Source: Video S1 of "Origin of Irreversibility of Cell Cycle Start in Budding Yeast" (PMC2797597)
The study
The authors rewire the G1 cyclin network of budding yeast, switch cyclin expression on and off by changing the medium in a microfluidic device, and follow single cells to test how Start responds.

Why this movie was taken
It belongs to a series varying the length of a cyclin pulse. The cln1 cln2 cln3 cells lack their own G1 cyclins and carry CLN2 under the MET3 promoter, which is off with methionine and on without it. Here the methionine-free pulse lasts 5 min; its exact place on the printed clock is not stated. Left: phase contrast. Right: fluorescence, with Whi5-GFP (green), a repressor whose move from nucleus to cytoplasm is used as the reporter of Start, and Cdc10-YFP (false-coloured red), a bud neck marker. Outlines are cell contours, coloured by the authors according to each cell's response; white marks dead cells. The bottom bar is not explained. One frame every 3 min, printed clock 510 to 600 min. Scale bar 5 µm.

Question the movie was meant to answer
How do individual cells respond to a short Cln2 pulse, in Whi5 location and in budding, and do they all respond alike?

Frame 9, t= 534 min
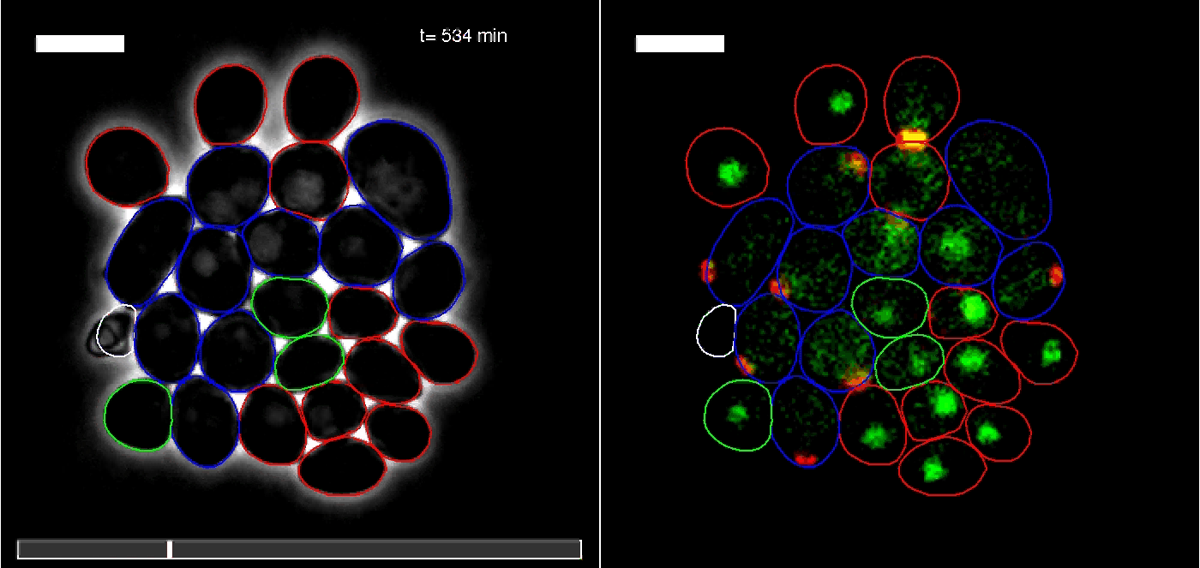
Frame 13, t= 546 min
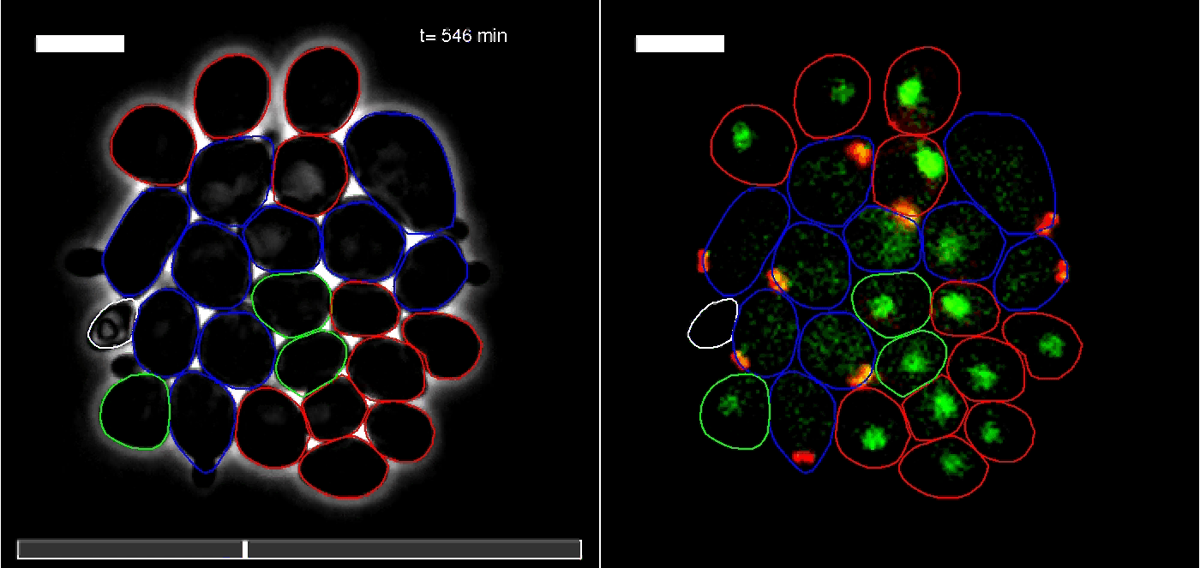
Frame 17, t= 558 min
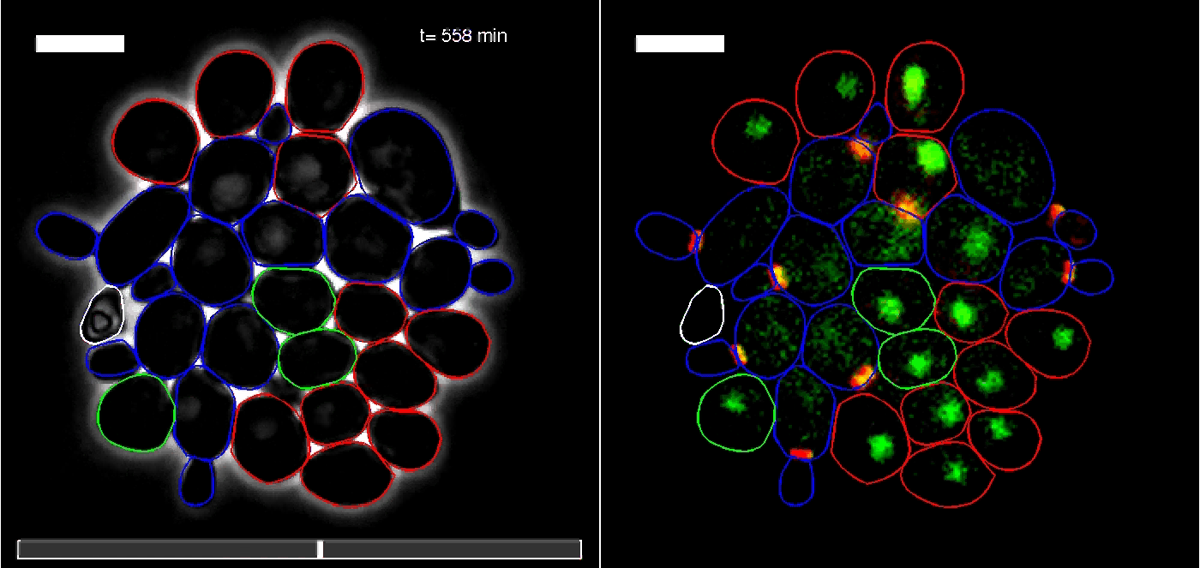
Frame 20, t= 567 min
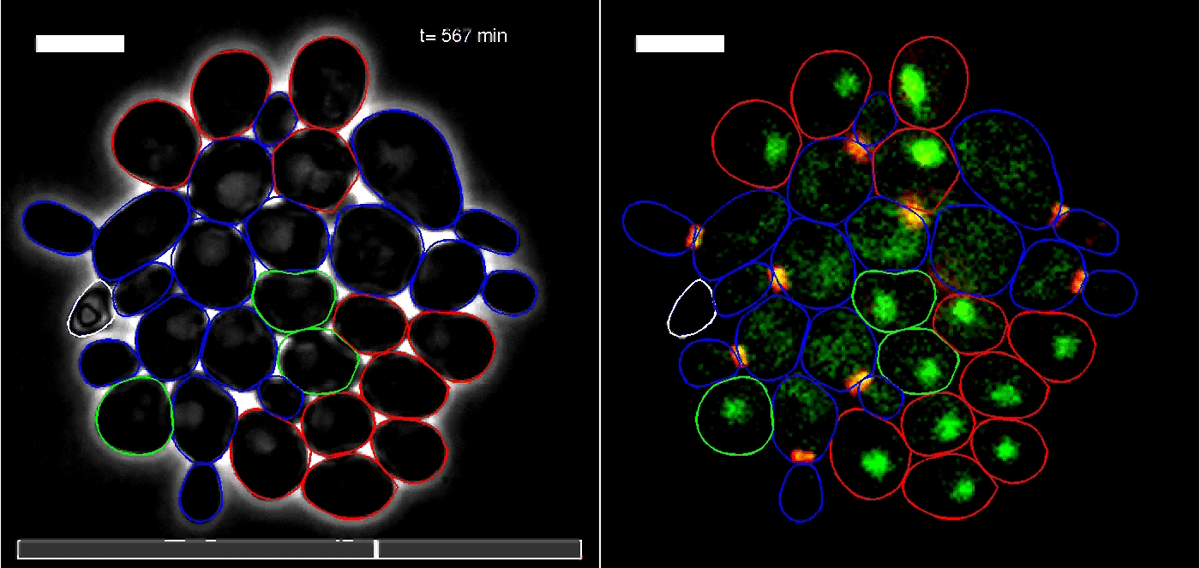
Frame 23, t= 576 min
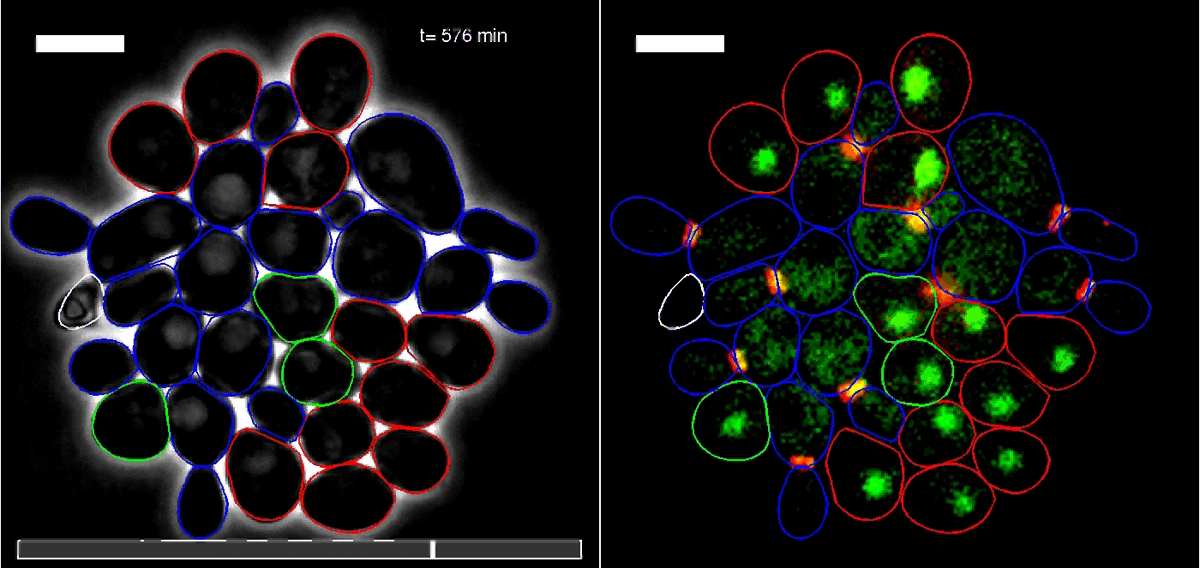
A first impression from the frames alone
Committed late after a prolonged partial Whi5 state. Seen: through the main response (525-534 min) this cell keeps a nuclear Whi5 patch, but the patch is diffuse with visible cytoplasmic Whi5. It hovers there for about 30 min, disperses by 564 min, gains Cdc10 by 570 min and has a clear bud by 591 min. Established: Cln2 is short-lived, so a bistable Start switch should be decided soon after a 5 min pulse. Inference: the cell may have lingered near an unstable intermediate state before slow feedback or B-type cyclin carried it over. Growth-driven or leaky MET3-CLN2 release are alternatives. The patch was already rather diffuse at 510 min, so it may have been predisposed before the pulse.

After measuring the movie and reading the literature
One yeast cell commits to division 36 minutes late
After a five-minute burst of a division-triggering protein, nine of ten responding yeast cells committed almost together, while one kept its division brake (Whi5) mostly but less tightly in the nucleus for half an hour and then released it quickly, for a reason the movie cannot show.

Budding yeast lacking their own G1 cyclins received a five-minute Cln2 pulse at clock 510 min. Nine of ten blue-outlined cells lost nuclear Whi5 at 525-531 min. The tenth kept it until 561 min, lost it at 564, gathered Cdc10 at 567-570 and had an outlined bud by 591 min. This is a real Start, about 36 minutes late, in 1 of the 13 cells not yet released; the other twelve stayed in G1 to the end.

What cannot be tested comes first. No movie here gives the late-exit rate without a pulse, and nothing reports MET3, SBF or Clb activity in this cell. Its cause is untested.

Was there a partial Whi5 state beforehand? Two measures disagree. The share of signal inside the nuclear disc steps down as the other cells respond, stays low for about 30 minutes and, just before exit, is the lowest of all 13 unreleased cells: 0.72 of baseline against 0.83-0.99 in nine reds and 0.81-0.90 in three greens. Nuclear-minus-cytoplasmic contrast is less convincing: 0.81 of the blocked median against 0.88-1.18, but inside the blocked range with a longer baseline, and 0.78-0.81 before any response. It dipped much less than the three green cells, yet they recovered and it did not clearly do so. I count the state as probable but slight.

A bistable switch held near its unstable point is not shown. The strain lacks CLN1 and CLN2, whose loop the paper shows to be needed for irreversibility. There is no long ramp, though a fall in the last 3-6 minutes is possible. A slow push from B-type cyclins or Bck2 stays open, at about 0.3.

A plainer account is about as good, at 0.45. A mother-bud pair was already past Start at 510 min and regained nuclear Whi5 at 537-540 min, so it probably committed before the pulse. One such escape would predict about 0.8 late Starts here, but the interval is 0.02-4.4, the methionine timing is not stated and the device paper reports complete arrest in methionine. That the late cell is also the one with the lowest disc share counts against coincidence. It was also larger than every tracked blocked or partial cell at the start, so predisposition is not excluded, although Fig S4 shows no clear size effect with a 10-minute pulse.

Other movies do not decide: S2 lacks Whi5 and S3 used a strong pulse. The paper colours this cell as released, says released cells had wild-type timing and plots only fast ones. What is new is one unreported late exception, of uncertain origin.

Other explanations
1) Pulse-dependent lingering, then carry-over by Cln-independent activity such as Clb5/6 or Bck2-SBF (about 0.3). For: disc share steps down with the pulse response, is held about 30 min and precedes commitment; the authors presume Clb-Cdk keeps Whi5 phosphorylated after Cln loss. Against: N-C is at the edge of the non-responder range; CLN1,2 are absent, so the Cln loop is missing, and the paper finds Start reversible without it; Cln2 lives 5-10 min; 3 of 3 greens dipped further and came back; no ramp is shown.
2) Delayed or second MET3 burst, or slow methionine return in the packed interior (about 0.15). For: interior position; extrinsic MET3 noise 0.37. Against: interior neighbours exited at 525-531 min; no reporter here.
3) Predisposition by size or growth (about 0.1). For: at 510 min cell 8 (4,141 px) was larger than all 9 tracked reds (2,119-4,076) and 3 greens (2,181-3,163), so size is not excluded here; its patch was already diffuse. Against: its growth (28%) was matched or exceeded by most reds and all greens; Fig S4 shows no clear size dependence with a 10-min pulse.
4) Focus or bleaching. The shared dip in reds explains part of the N-C fall, not the exit, ring and bud.

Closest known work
PMC2797597 (source, opened) is nearest: same colony, partial reversible Whi5 exit and all-or-none release. Left as new: one cell that releases fully 36 min late, with a possible weak partial state before it.
PMC2194624 (opened by passages): same cln1,2,3 MET3-CLN2 device system; all cells arrest in 1x Met; in 78-min pulse trains small daughters not finished with their cycle miss a pulse and bud at the next. Differs: a further pulse is given.
PMC4378612 (opened by passages): Whi5 integrates Cln3 activity; Whi5 nuclear-entry half-time 10.6-13.7 min after Cdk1 inhibition. Differs: sustained Cln3 input.
PMC3352082 (opened by passages): Start as cooperating Cln and Clb switches; theory, no late single cell in the passages read.

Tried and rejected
Cdc10 before Whi5 exit: rejected, the same edge sector reads 14-15 at 513 and 531 min beside a glowing neighbour. Slow ramp: no negative slope, but a fall in the last 3-6 min remains possible. My earlier reading that the cell 'largely recovered' at 552-555 min: withdrawn, since 558-561 min fell to 0.82-0.73 and disc share never recovered. Other late exits: 0 of 9 reds and 0 of 3 greens to 600 min, including two reds lost by the tracker. Size as cause: not excluded, cell 8 is larger than all tracked reds and greens. Repeated or spliced frames: no near-zero frame differences. S2 for late budding: none by eye.

